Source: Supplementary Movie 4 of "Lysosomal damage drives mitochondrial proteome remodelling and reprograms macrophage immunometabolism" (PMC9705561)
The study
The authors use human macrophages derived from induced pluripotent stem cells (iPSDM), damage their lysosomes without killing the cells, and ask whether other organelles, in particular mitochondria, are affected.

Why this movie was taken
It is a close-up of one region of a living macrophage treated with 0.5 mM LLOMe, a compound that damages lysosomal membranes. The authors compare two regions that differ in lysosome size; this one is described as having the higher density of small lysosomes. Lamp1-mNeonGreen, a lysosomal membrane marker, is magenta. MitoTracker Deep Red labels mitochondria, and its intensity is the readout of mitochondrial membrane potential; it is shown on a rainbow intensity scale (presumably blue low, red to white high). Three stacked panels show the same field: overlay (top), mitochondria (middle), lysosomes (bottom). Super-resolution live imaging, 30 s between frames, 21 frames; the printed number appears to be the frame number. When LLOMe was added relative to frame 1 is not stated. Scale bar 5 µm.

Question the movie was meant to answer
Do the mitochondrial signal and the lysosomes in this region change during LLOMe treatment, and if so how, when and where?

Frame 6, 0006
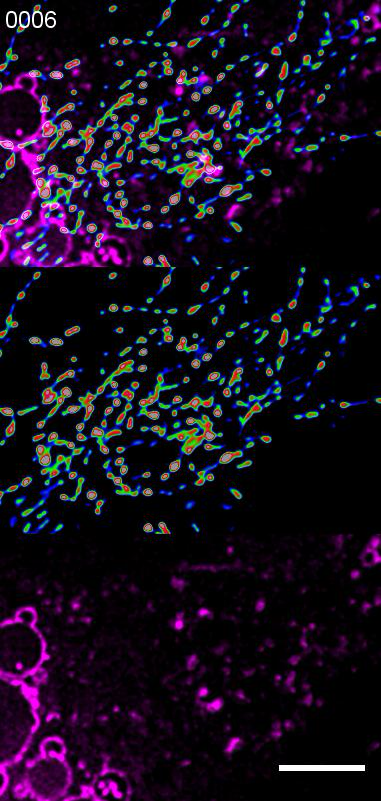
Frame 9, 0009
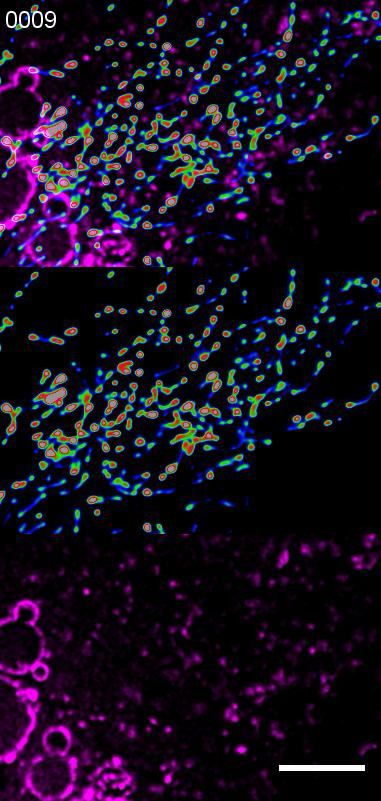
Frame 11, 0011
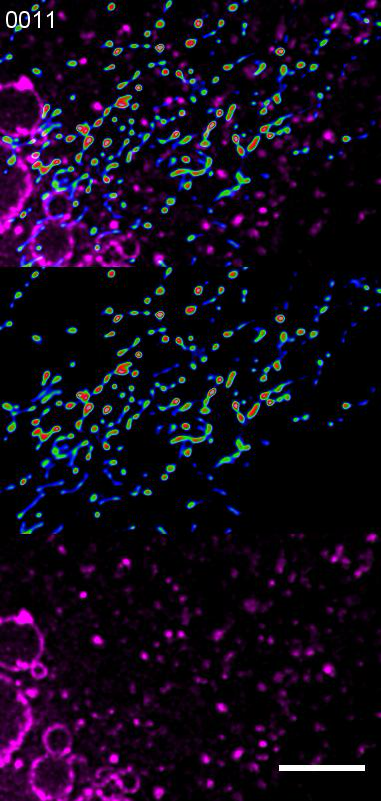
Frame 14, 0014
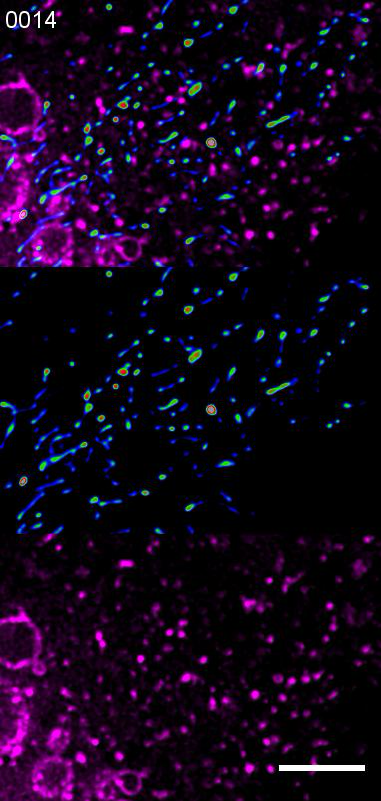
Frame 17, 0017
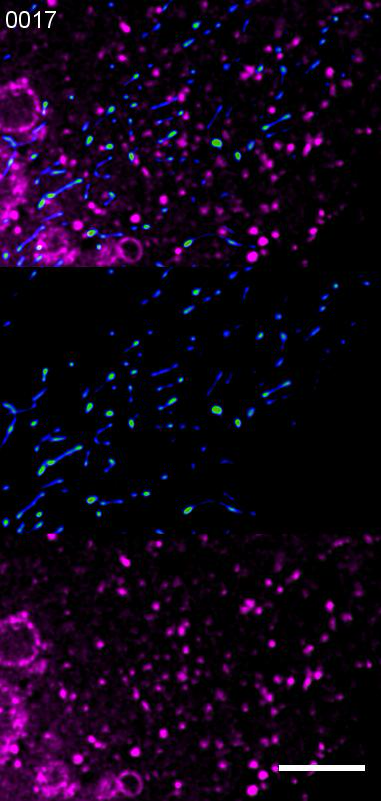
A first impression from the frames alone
Mitochondria next to the large vacuoles go from hottest to dimmest before the central population. Seen: at 0002-0003, and again at 0009, mitochondria touching the large vacuoles are among the strongest in the field. By 0011-0013 that zone holds mostly thin, low-level tubules, while beads and the curved tubule farther out still have top-level cores. The far-peripheral strings fade last, mainly 0014-0017. Inference: the loss may be graded with distance from the large vacuoles, inside a region chosen for its small lysosomes. That would fit a diffusible or contact-borne signal from the largest damaged compartments. The earlier notes found no pairing with small lysosomes, but a gradient from the vacuoles is a different test. A depth change around collapsing vacuoles is the main alternative.

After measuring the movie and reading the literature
Mitochondria beside big vacuoles fade barely, if any, sooner
In one region of one cell, mitochondria beside the large damaged lysosomes lose their bright cores only slightly and briefly before their neighbours and then stay visible longest, while the clearer effect, faster loss in the vacuole-filled cell body than in the cell's arm, is the paper's own published result.

The tests that would decide this, raw volumetric intensity, a potential-independent matrix marker, galectin-3 and more cells, cannot be run on these movies. What follows is one crop of one cell.

LLOMe makes mitochondria in this macrophage lose MitoTracker signal. The first reader suggested that, within the small-lysosome region, loss starts beside the few large vacuoles and spreads outward.

Part of the observation holds. Mitochondria beside the vacuoles are saturated at frames 2-3 and 9, and at frame 12 only 11 of 49 within 4 µm keep a hot core, against 32 of 70 at 4-12 µm (uncorrected, frame chosen after looking). They were not special before: at frame 3 hot cores are commoner farther out, and at frame 9 the 4-8 µm zone has more. The frame 9 revival also appears in the other area, the cell body and a neighbouring cell, which points to a field-wide change such as focus or illumination.

The inferred gradient is not robust. Half-times from frame 9 are 10.8, 11.5 and 11.1 frames near, mid and far, and objects show no significant relation with distance in any of frames 9-16. The near zone is clearly behind the mid zone only at frame 11 (0.78, 0.64-0.96), level at 10 and 13, and ahead by 17. An inserted one-frame lead would have shown at frame 10 as 0.64, where 0.99 was found. A relation from frame 3 (rho 0.32) fades when timing starts at frames 4-9. The last signal is mostly dim tubules by the lower vacuoles, not the peripheral strings.

The measure is not blind: in the whole cell, the vacuole-filled body keeps 0.21 of frame 3 signal at frame 9 and the arm 0.55. That is the paper's own claim, plotted in Fig. 4j, with contact-scale versions in Fig. 3k-n and Supp. Fig. 4a,b. Two cautions: at frame 5 the contrast disappears with frame 2 as baseline, and a neighbouring cell with almost no Lamp1 signal drops as early as the body. So order in space is seen, but lysosome size as its cause is untested here.

The Fig. 4k montage appears to use every third movie frame yet labels them 30 s apart, and Methods mention 10 s stacks; the caption's 30 s may be threefold too long (inferred).

A finer gradient would be the only new part. I give it 10%.

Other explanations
1. Weak true lead of vacuole-adjacent mitochondria, the fine-scale tail of the published area II effect (about 20%, of which a full one-frame lead is the less likely part). FOR: frame 11 dip, frame 12 hot cores, frame 3 centroid. AGAINST: no half-time relation, absent at frames 10 and 13, reversed by 15-17, not robust to start frame.
2. Depth change or movement as vacuoles shrink (about 10%). FOR: the clump right of the upper vacuole gives way to thin tubules of different outline and the lower-left population looks replaced. AGAINST: Methods describe z-stacks, though the movies do not say whether they are projections. Untested.
3. Bleaching as contributor: no untreated MitoTracker Deep Red movie was available. Supp. Fig. 6c shows MitoTracker retained to 600 s in a Lamp1-mNeonGreen cell with no LLOMe mentioned, against bleaching alone, but display scaling is unknown.
4. Diffusible signal from the largest vacuoles: predicts half-time rising with distance; not seen from frame 9.
5. For the region order itself: a general body/arm or illumination difference rather than lysosome size. FOR: the neighbouring cell, Lamp1 mean about 1.8, keeps 0.27 at frame 5 and 0.17 at frame 9 of frame 3, like the body (0.32, 0.20) and unlike the arm (0.57, 0.55). Its signal is weak and near the display floor.

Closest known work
PMC9705561 (source; opened in passages, Figs 3, 4, Supp. Figs 4, 6): same cell and probe. It reports faster loss in the enlarged-lysosome region and lower signal beside galectin-3-positive vesicles. Only the scale differs: region or contact, not a micrometre gradient inside area I. What would be left as new is that gradient, and it is not established here.
PMC7224388 (opened by keyword): LLOMe releases lysosomal enzymes into the cytosol; passages found give no mitochondrial distance test.
PMC11698090 (opened by keyword): LLOMe permeabilisation probe; passages found contain no mitochondrial potential test.
PMC8076251 (search abstract only, not opened): distance of endo-lysosomes to mitochondria for sterol transfer, not damage.
Six searches showed no paper mapping depolarisation against distance from damaged lysosomes.

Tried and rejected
Distance bins from four or two vacuoles; object-level correlations; half-time, centroid and retained fraction per tile with total, hot-core and area measures, from frames 3 and 9; ratio maps; bootstrap with inserted one-frame lead; start-frame sweep, random-border-source null, Fisher tests, neighbour and baseline comparison. Best cases for the gradient: frame 11 dip, frame 12 hot cores, frame 3 centroid; none survives other choices. The body-arm contrast also depends on baseline: body vs arm at frame 5 is 0.32 vs 0.57 from frame 3, 0.59 vs 0.79 from frame 4, 0.85 vs 1.30 from frame 1, but 0.87 vs 0.89 from frame 2; at frame 9 the order holds for all four baselines. By frame 17 the body retains slightly more than the arm, a reversal, for all four. Limits: compressed, clipped colour scale; fixed circles although vacuoles shrink; overlapping inference from one cell; no potential-independent marker. A check failed and was rerun as a check.

